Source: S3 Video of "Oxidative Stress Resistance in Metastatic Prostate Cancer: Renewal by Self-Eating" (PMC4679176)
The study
The authors treat PC-3 cells, a p53-deficient human line from a bone metastasis of prostate cancer, with plumbagin, a naphthoquinone that generates reactive oxygen species. They follow the cells for 48 h by time-lapse microscopy, alongside flow cytometry and gene expression at set time points, to study how the cells respond to oxidative stress.

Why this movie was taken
It is a detail view from the time-lapse of cells in 2 µM plumbagin; imaging began immediately after the drug was added. It is label-free quantitative phase imaging on a Tescan Q-PHASE holographic microscope (10x/0.30 objective), with no stain or fluorescent marker. Gray level reports cell mass density, from -0.6 (white) to 3.9 pg/µm² (black), so darker means more mass per area. Single panel, after an opening title card. A clock is printed at top left, apparently hours:minutes (the unit is not stated). The frame interval is not stated. Scale bar 30 µm.

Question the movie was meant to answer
How do individual plumbagin-treated PC-3 cells behave over time, in shape, mass distribution and any contact with neighbours?

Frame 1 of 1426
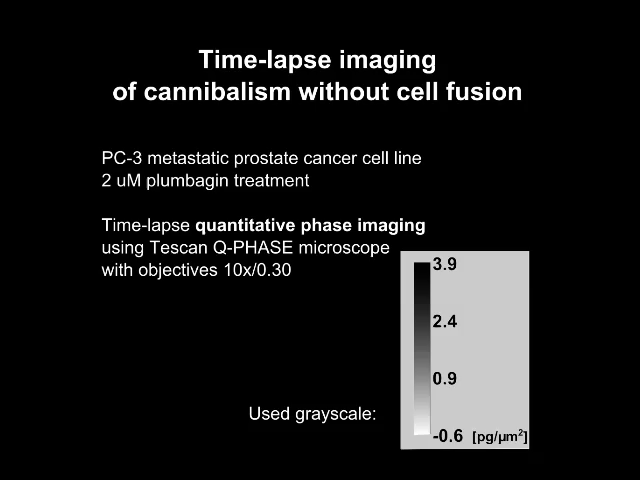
PC-3 cells are adherent, motile carcinoma cells that grip the substrate through integrin adhesions, push out actin-rich lamellipodia and contract with actomyosin. They lack functional p53, so one major route from damage to arrest or apoptosis is missing. Plumbagin cycles between quinone and semiquinone, passing electrons to oxygen, and it also reacts with thiols such as glutathione. Other work links the resulting oxidative stress to mitochondrial damage, cytoskeletal disturbance and death, although 2 µM may leave some cells alive and active.

The experiment asks what individual cells do under that stress, including to each other. Cell mass per area, mostly protein, makes the contrast: a spread cell should be pale at its thin edge, and a rounded or engulfed one dense. In cannibalism or entosis, one cell encloses another, and the inner cell stays membrane-bounded, often inside a vacuole, until it dies, escapes or is digested. In fusion, the membranes merge and the cytoplasm is shared.

No cell is visible yet, so their state cannot be judged. This title card gives only the treatment, the mass scale and the authors' reading, "cannibalism without cell fusion". The coming frames must show whether one cell truly encloses another, since simple overlap would also add mass along the light path.

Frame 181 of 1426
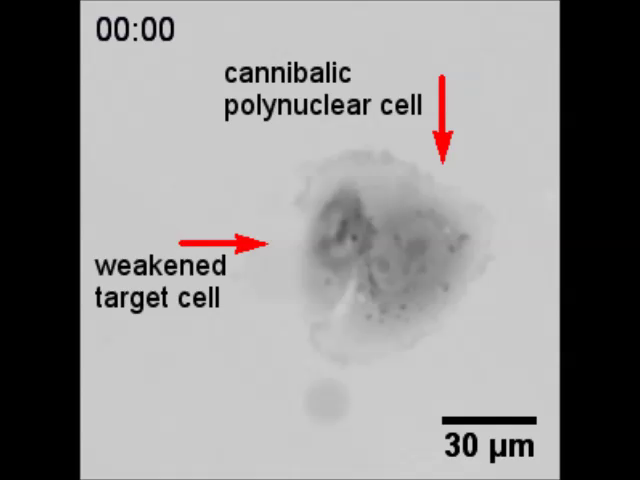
Two PC-3 cells lie pressed together at clock 00:00, and neither has visibly engulfed the other. The larger one, labelled cannibalic and polynuclear, is well attached: its mass thins gradually into a broad, ruffled margin, as expected of an actin-driven lamella. Its compact dense bodies, one inside a paler oval, are probably nucleoli within nuclei, but without a DNA stain the number of nuclei is uncertain. The smaller granules are probably lipid droplets or lysosomes.

The labelled target holds more mass per area in a compact, uneven body with a pale centre, possibly a vacuole. That suits a cell retracting and losing adhesion, though "weakened" is the authors' judgement. A pale cleft partly separates the two bodies, while thin lamella skirts the target's far end; its owner is unclear.

If the clock starts at drug addition, multinucleation must predate plumbagin, perhaps through failed cytokinesis or earlier fusion. If it was reset for this clip, that argument fails.

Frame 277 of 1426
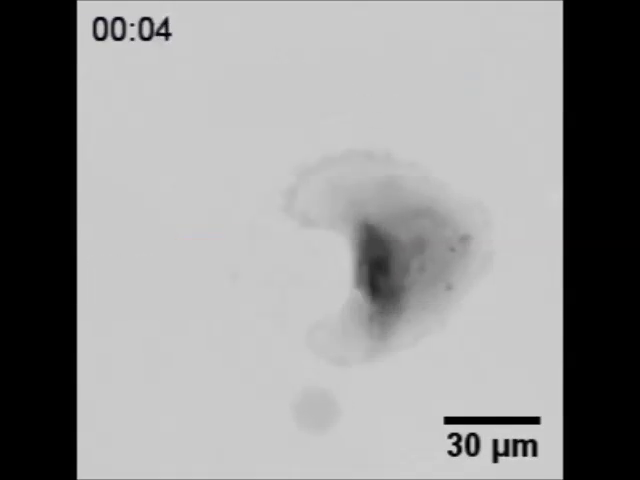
The target cell has contracted hard against its larger neighbour within four clock units, probably minutes. Its outer margin has pulled back by about 14 µm, and its uneven body is now a narrow band with much more mass per area. Fast retraction like this suggests that adhesions have let go and actomyosin is drawing the body in, so it stands taller, or has slid partly over or under the neighbour. Overlap alone could supply some of the added mass. The pale centre is gone from view, either collapsed or hidden.

The larger cell stays spread, and its lamella now reaches past both ends of the target, with the upper arm slightly extended. These thin sheets stayed put as the target withdrew, so they probably belong to the larger cell, settling a doubt from the last note. The smooth concave edge between them suggests tension. The target still lies along this open edge, so enclosure is not shown.

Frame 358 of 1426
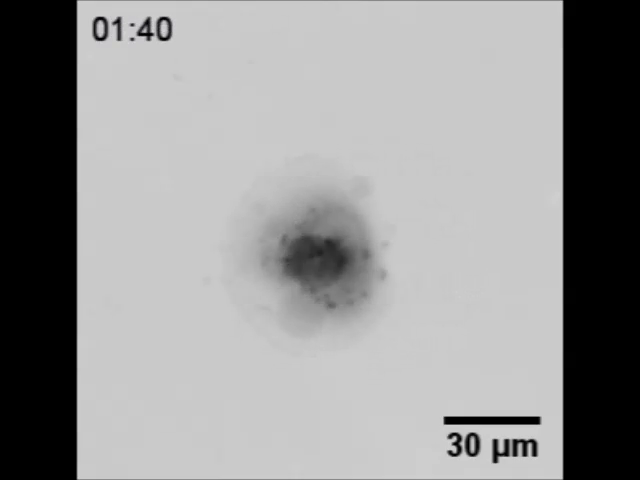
The target is first stacked over or under the host and then moves to its flank, while the host's lamella closes around it. From 00:07 to 00:18 the dense target covers the host's nuclear region. By 00:22 it has shifted about 12 µm to the side with less mass per area, and the host's nuclear region shows through again. Such quick covering and uncovering suggests a loosely held cell sliding or rolling across its neighbour, with overlap supplying much of the added mass.

The lamella's two arms narrow the gap, probably by actin-driven spreading, and by 00:51 a thin sheet rings the target. The host also shows two pale ovals with dense spots, supporting two nuclei. By 01:27 the target is compact, smooth-edged and about 20 µm across, and it again moves inward over the host's nuclear region.

By 01:40 the host has contracted from about 75 to 60 µm across, probably through actomyosin, and the overlapping bodies carry more mass per area. The target's boundary persists, which argues against cytoplasmic mixing. A projected view cannot tell engulfment from stacking, and no vacuole is clear. A pale, low-mass sphere joined the host's margin by about 00:15 and now overlaps it.

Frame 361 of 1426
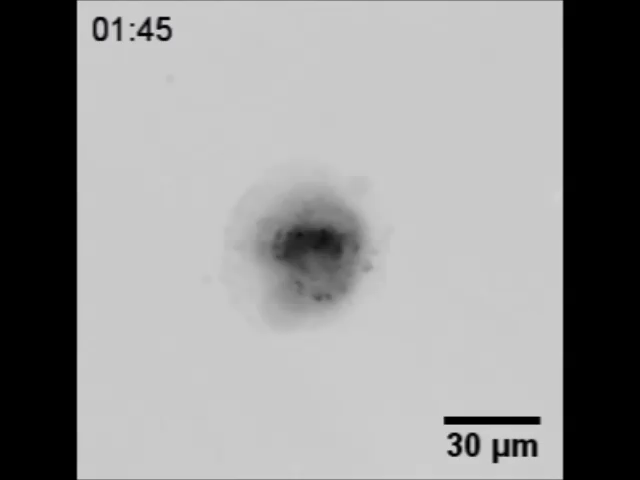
The host and target keep contracting into a single rounded mass, and the target region is changing shape. Over five clock units the host draws in from about 61 to 56 µm along its longer axis, and the main body becomes more compact. This suggests adhesion release and continued actomyosin tension, rather than fresh spreading.

The densest material has gone from a rounded body about 15 µm deep to a band about 10 µm deep and 21 µm long, with more mass per area. Beside it lies a paler zone fringed by granules. Granules like these already edged the host's nuclear region while the target lay beside it, so the paler zone is more likely a host nucleus than the target. Host contraction may be squeezing or tilting the target into the band. Host cytoplasm pushed into a crescent, as in entosis elsewhere, is less well supported.

The target's once smooth edge now grades into its surroundings on one side, so my earlier argument from a persistent boundary is weaker. Neither fusion nor digestion is shown.

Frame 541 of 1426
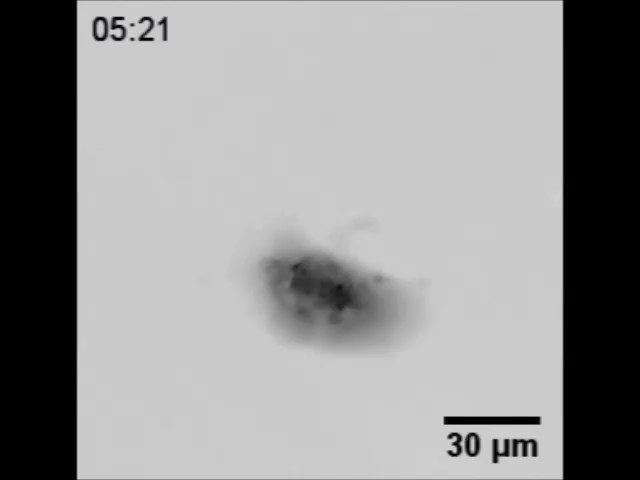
The host is still contractile and motile, and over about 3.6 h (reading the clock as hours:minutes) it turns from rounding up to polarized spreading. It drew in its remaining skirt until about 03:00, then sent small lamellae out at opposite ends. From 04:09 one side won, and by 05:21 a broad, thinning front faces away from a narrower rear. Front actin assembly and rear contraction probably drive this, so the earlier contraction was not terminal.

The dense material travels with the host, and no separate target cell emerges. That favours internalization, though a firmly attached cell would travel too. From 02:21 to 04:09 the dense band curved around a paler rounded zone, which could be the target or its vacuole, or a second host nucleus with organelles packed against it. The band then tilted and loosened into granular clumps with less mass per area. Host flattening alone could do this; early target breakdown is possible, but neither digestion nor fusion is shown.

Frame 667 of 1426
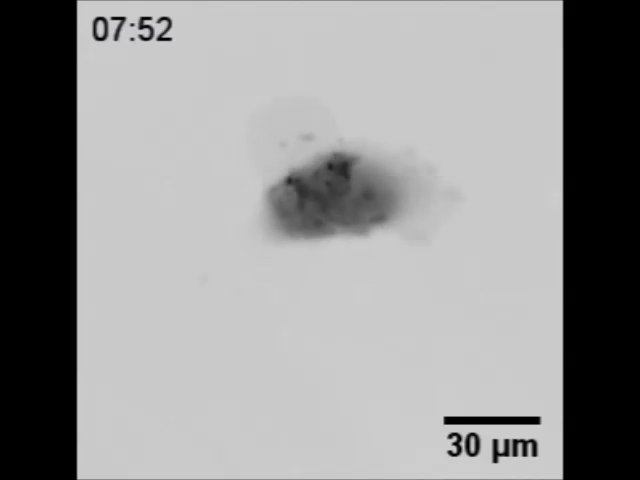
A very dilute sac swells at the host's edge, while the host, still alive and motile, reverses its polarity. Until 06:37 the host barely moves, but a thin pale bulge lifts along its concave margin and by 06:48 is a smooth dome containing a granule. The host's new lamella hides it for about 15 min. At 07:24 it stands clear as a round sac about 25 µm across, and by 07:52 it measures about 29 µm. Smooth swelling with little mass suggests water entry beneath a detached membrane, as in the blebbing of oncosis elsewhere (PMC3513597). Its owner is unclear: dying target and host bleb both fit.

By 07:01 the host spreads a broad lamella from the side opposite its earlier front, and by 07:34 the old front is a thin tail. It then turns again, with a thin fan leading at 07:52, about 30 µm from where it began. Actin assembly at one side with contraction at the other would explain this.

The dense band opened into two granular clumps by about 05:46, and both kept their identity through the turns. No target outline is distinguishable; host organelles packed between nuclei, or target remnants, fit. Cytoplasmic mixing cannot be ruled out.

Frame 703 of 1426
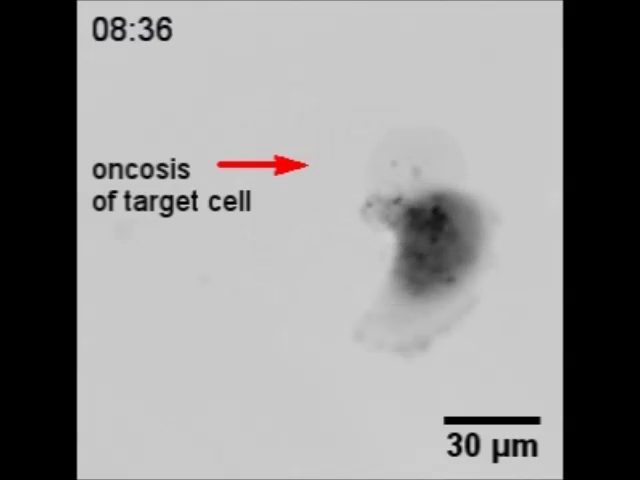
The host turns steadily as it crawls, carrying the dilute sac with it. Its lamella sweeps through roughly a right angle, probably as actin assembly shifts along the margin. The body follows by about 35 µm in 44 min and ends as a crescent with a concave rear, so motility and contraction remain vigorous under plumbagin.

The authors' label appears at about 08:20 and seems to identify the sac as the target dying by oncosis. In that death, failing ion pumps let salt and water in, so the cell swells and blebs until its membrane ruptures (PMC3513597). In this study's other clips, PC-3 cells dying this way at the same dose raise just such a pale round sac beside a shrunken granular core, so the target is the likelier owner and a host bleb less so. The sac now holds steady at about 30 µm, so the swelling seen earlier has nearly stopped, and rupture is not visible.

If so, the target extends beyond the host's outline, weakening my earlier case for full internalization. The two dense clumps also draw together, while a granular, vesicle-like tail emerges at the rear, next to the sac. It could be the target's collapsed core or retracting host membrane.

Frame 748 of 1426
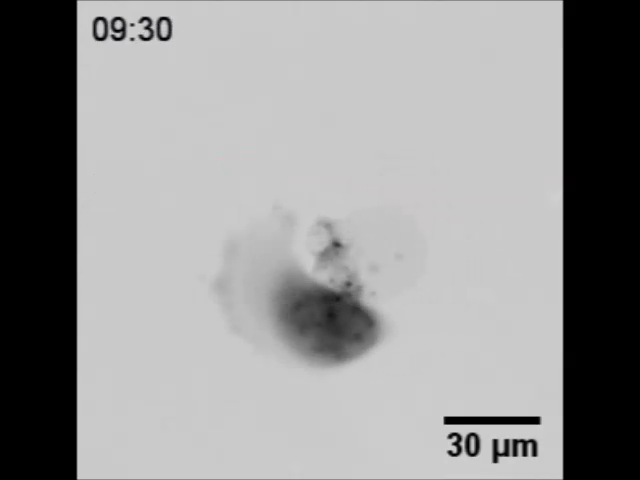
The host keeps crawling and turning the same way, and its trailing side draws away from granular material that it had overlapped. Its lamella sweeps through at least another right angle and by 09:22 curls up beside the trailing cluster. The body travels about 40 µm in 54 min, so actin-driven motility is still strong. The curl could be the start of renewed enclosure, or simply the same persistent turn.

The dense clump slides to the host's rear edge by 09:12, then loosens into a chain of granules and vesicles that lengthens outside the body and stays attached. Target remnants, once stacked on the host or held in an open pocket, would explain this best; expulsion or shed host rear membrane remain possible. My reading of the clumps as host organelles between nuclei now looks less likely.

The sac is dragged along beside this chain, still about 30 µm wide and barely above background mass. That supports a leaky, tethered ghost, but rupture itself is not seen.

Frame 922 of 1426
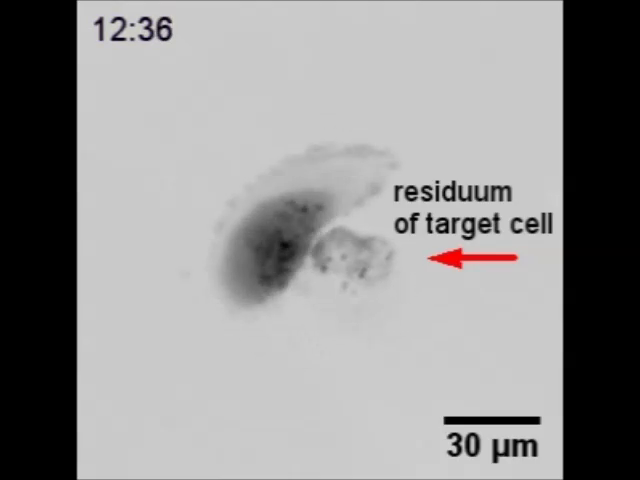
The host circles vigorously while the target survives outside it as a pale remnant tethered to it. The host's lamella keeps sweeping the same way, completing roughly a full turn in about 3 h, probably because actin assembly stays biased toward one end of the front. That rules out any obvious failure of its motility under plumbagin.

As it turns, the host passes over or under both target parts. The granular chain merges with the base of the lamella by 10:06 and the sac is covered by about 10:30. A pale lobe shows again by 10:42 and a rimmed, granular body by 10:49, with the sac beyond the lamella. By 11:51 this body, later labelled the target's residuum, is clear of the host and about 20 µm across. The sac is nearly undetectable by 12:36.

The residuum holds about 0.15 ng of dry mass and the sac less than 0.1 ng, against roughly 0.3–0.45 ng in the compact target at the start. Yet host and remnant together stay near 1.6 ng throughout. The missing part may have been taken up or still lie over the host, or leakage may have been offset by host growth.

The ghost's separate outline argues against complete fusion, and its repeated overlap and exposure make full internalization look weak.

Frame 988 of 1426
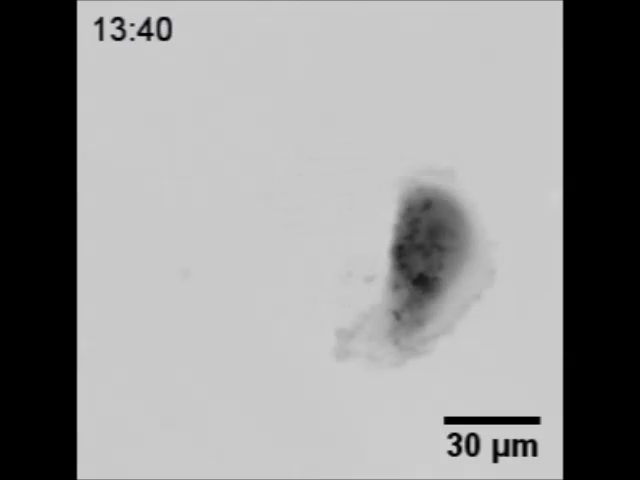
The host swings round the target's residuum and covers it again, within about an hour. Its lamella sweeps through more than a right angle in the same direction as before, and its body travels about 50 µm, so actin-driven crawling under plumbagin remains strong. The residuum stays attached at the host's concave rear and is towed along. At 13:01 it is still a rimmed, granular body, but by 13:15 it narrows against the host's flank as the lamella comes round. By 13:25 it merges into the host's tapering end, and by 13:40 no separate outline remains.

Traction and compression probably deformed this soft ghost before the host overlapped it. Renewed engulfment is possible, but the host may simply have crawled over it, as earlier disappearances were reversed. The sac has faded to a barely detectable halo around a few granules, and it falls behind as the host moves off. Its last contents are therefore probably being lost or left behind. The dense granules along the host's rear were already there before the overlap, so they need not be ingested material, and neither digestion nor fusion is shown.

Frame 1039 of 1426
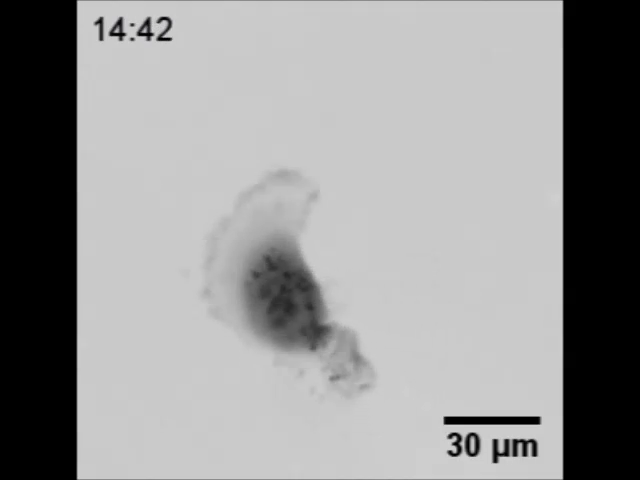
The host uncovers the target's residuum and tows it away, so the latest overlap did not end in lasting uptake. By 13:51 the ghost already shows again at the host's end, and by 14:09 it is a pale, rimmed body on the flank. Its quick return with a rim suggests it was only overlapped or compressed, rather than digested.

The host continues its turn in the same direction. Its lamella spreads while the opposite tail thins and then pulls in by 14:21. The body then moves faster, making more than half of its roughly 45 µm advance by 14:42. Adhesion release with actomyosin contraction at the rear would explain this surge.

The ghost trails and stretches, held by a narrow, dense knot at the host's rear. The knot may be host cortex gripping it, or condensed target remains; the dense spot in the host at 13:40 was probably this same material. A firm attachment with separate outlines argues against complete fusion, but limited membrane continuity or uptake cannot be excluded.

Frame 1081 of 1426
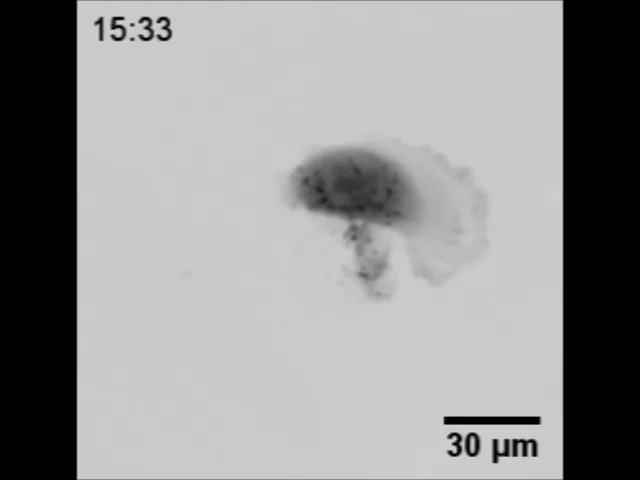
The host keeps circling in its usual direction and tows the target's residuum without taking it in. Its lamella swings through roughly 120°, as actin assembly probably stays biased toward one end of the front. The body travels about 40 µm, slowly until 15:15 and then faster as its rear swings round, which would fit adhesion release with actomyosin contraction.

The dense knot loosens from about 15:07, and by 15:33 its granules form a beaded neck outside the host's sharp rear edge. The knot was therefore probably condensed target material rather than gripping host cortex, although host membrane pulled into a tether remains possible. Its attachment shifts from the host's trailing end to the middle of its concave side.

After 15:15 the ghost narrows from about 15 to 10 µm and looks more granular, so it is probably being stretched or folded. Some lost or ingested material cannot be excluded. The lamella's tip now curls toward it, but a gap remains and no new enclosure is shown.

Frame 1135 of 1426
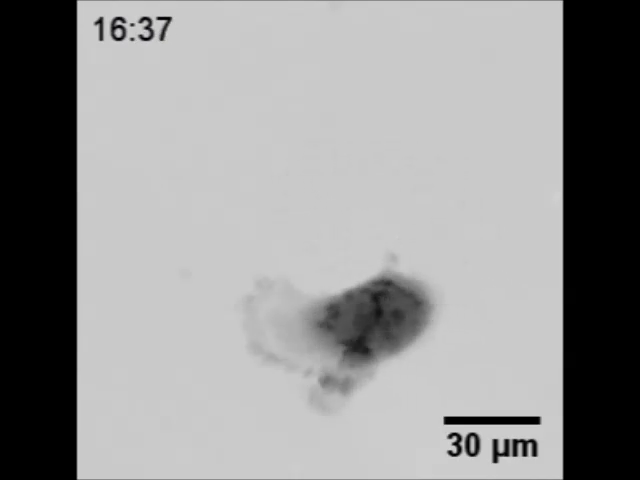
The host continues its turn, and this time its leading edge passes across the target's residuum without keeping it inside. By 15:54 the lamella reaches the ghost, and at 16:04 thin sheet borders or overlaps it. From 16:15 a new front spreads beyond it, and by 16:37 the ghost hangs from the outer flank rather than the concave rear. The lamella has therefore probably crawled over or under it. The host's front has swung nearly 180° as its body moved about 40 µm, probably through fresh actin assembly and rear contraction.

The beaded neck merges with the host by 15:54, leaving a dense clump at the ghost's base. Stacking and compression would explain this, but partial uptake is possible. A few granules detach.

As the host elongates, two paler ovals appear, each with a dense spot, and by 16:37 a granular line divides them. Two nuclei with nucleoli and organelles packed between would fit, so I dismissed that earlier reading too readily. Without a DNA stain, it remains unproven.

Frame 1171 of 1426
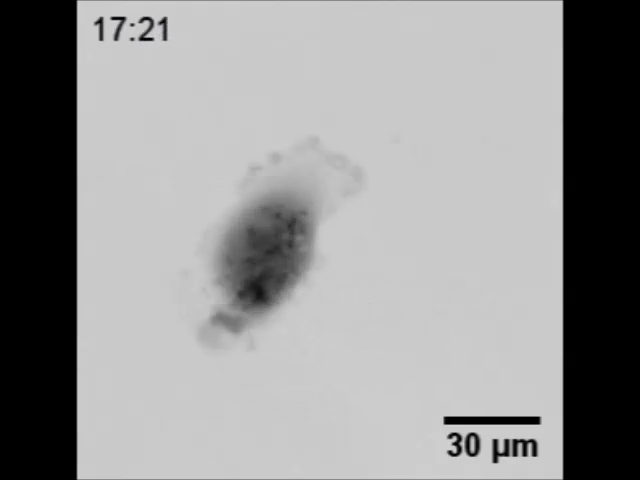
The host continues its turn and resolves a brief competition between its two ends. At 16:45 a small lamella spreads opposite the main one, but by 16:51 it has narrowed to a tail and by 16:58 it has pulled in. The body then advances fastest until about 17:06, which fits adhesion release with actomyosin contraction. New actin assembly meanwhile swings the front through roughly a right angle, and the cell moves nearly 40 µm overall.

The residuum is towed the same distance and ends at the host's trailing tip. It keeps its pale cap and denser band outside the host, so neither complete uptake nor complete fusion occurs. The dense clump at its base lies within the host's outline, forming a wedge continuous with the granular line by 16:51. Ingested target material, host organelles gathered at the attachment, or simple overlap could explain it.

The two paler ovals stay recognizable while the host is stretched, supporting two nuclei, but blur as the body narrows, probably because they rotate or overlap.

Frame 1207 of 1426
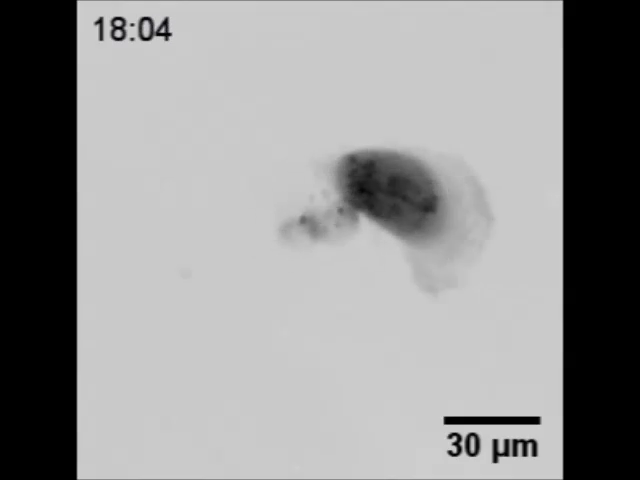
The host keeps circling in its usual direction, and as its rear pulls away it exposes more of the target's residuum. The lamella swings through roughly a right angle or slightly more, and the body moves about 40 µm, slowly until 17:34 and then faster. Continued actin assembly toward one end of the front, with contraction and adhesion release behind, would explain this.

The residuum is towed a similar distance. At 17:42 a second pale, rounded lobe emerges between its cap and the host, and by 18:04 the exposed remnant is about 25 µm long, up from about 15 µm, with a narrow contact at the host's rear corner. Part of the ghost was therefore probably stacked on or under the host, though a host bleb could form the new lobe. A few dense granules now lie in the remnant, but most of the dense clump stays with the host. Host organelles or ingested material thus remain possible, and simple overlap explains only part of it. Separation is not complete.

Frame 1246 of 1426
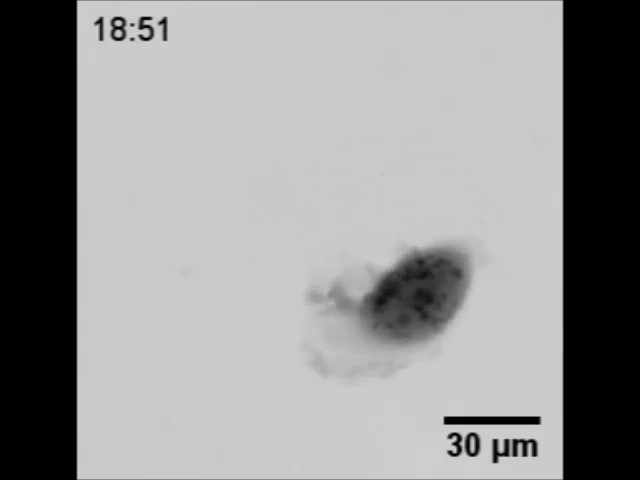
The host keeps circling in its usual direction, but in a pulse: it stretches, contracts, spreads again and then surges. Its lamella swings through roughly a right angle. At 18:36 the sheet narrows and the body becomes more compact, with more mass per area, then by 18:43 the lamella has broadened again. A small competing lamella at the opposite end disappears by 18:51, as the body makes its fastest advance, about 10 µm of some 33 µm overall. Actomyosin contraction with adhesion release at the losing end would explain this.

The residuum keeps its pale lobe and 20–25 µm exposed length, while its attachment shifts from the host's rear corner to mid-flank. The lamella now borders its base, without enclosing it.

The dense clump, which stayed at the attachment before, disperses into granules along the host's rear and later through its body. Host lysosomes or lipid droplets therefore seem likelier than one ingested mass, though small ingested fragments remain possible.

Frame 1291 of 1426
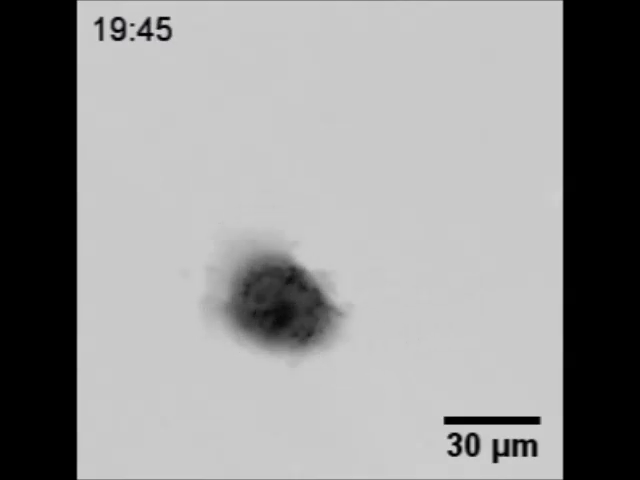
The host keeps turning in its usual direction, and as it turns it compresses and partly covers the target's residuum. The ghost still projects from its flank at 18:58, but by 19:09 the lamella has swept across its place and no rimmed outline remains. It leaves a dense streak running from the host's body into the lamella. By 19:22 the streak reaches the lamella's outer edge, and at 19:30, with the sheet drawn in, it ends as a granular knob on the flank. This continuity makes the knob probably the residuum, folded or flattened over or under the sheet, though a host fold is possible. Partial uptake cannot be excluded, but complete uptake looks unlikely.

The body moves about 40 µm, mostly before 19:27. It then pulses: the lamella draws in at 19:27, sheets spread at opposite ends at 19:34, and by 19:45 the cell is compact, about 30–35 µm across, with most sheet withdrawn. Competing actin fronts and renewed actomyosin contraction would explain this; earlier contractions were reversible, so it need not be dying. A dense clump gathers centrally from 19:19, perhaps host organelles, covered remnant, or greater thickness.

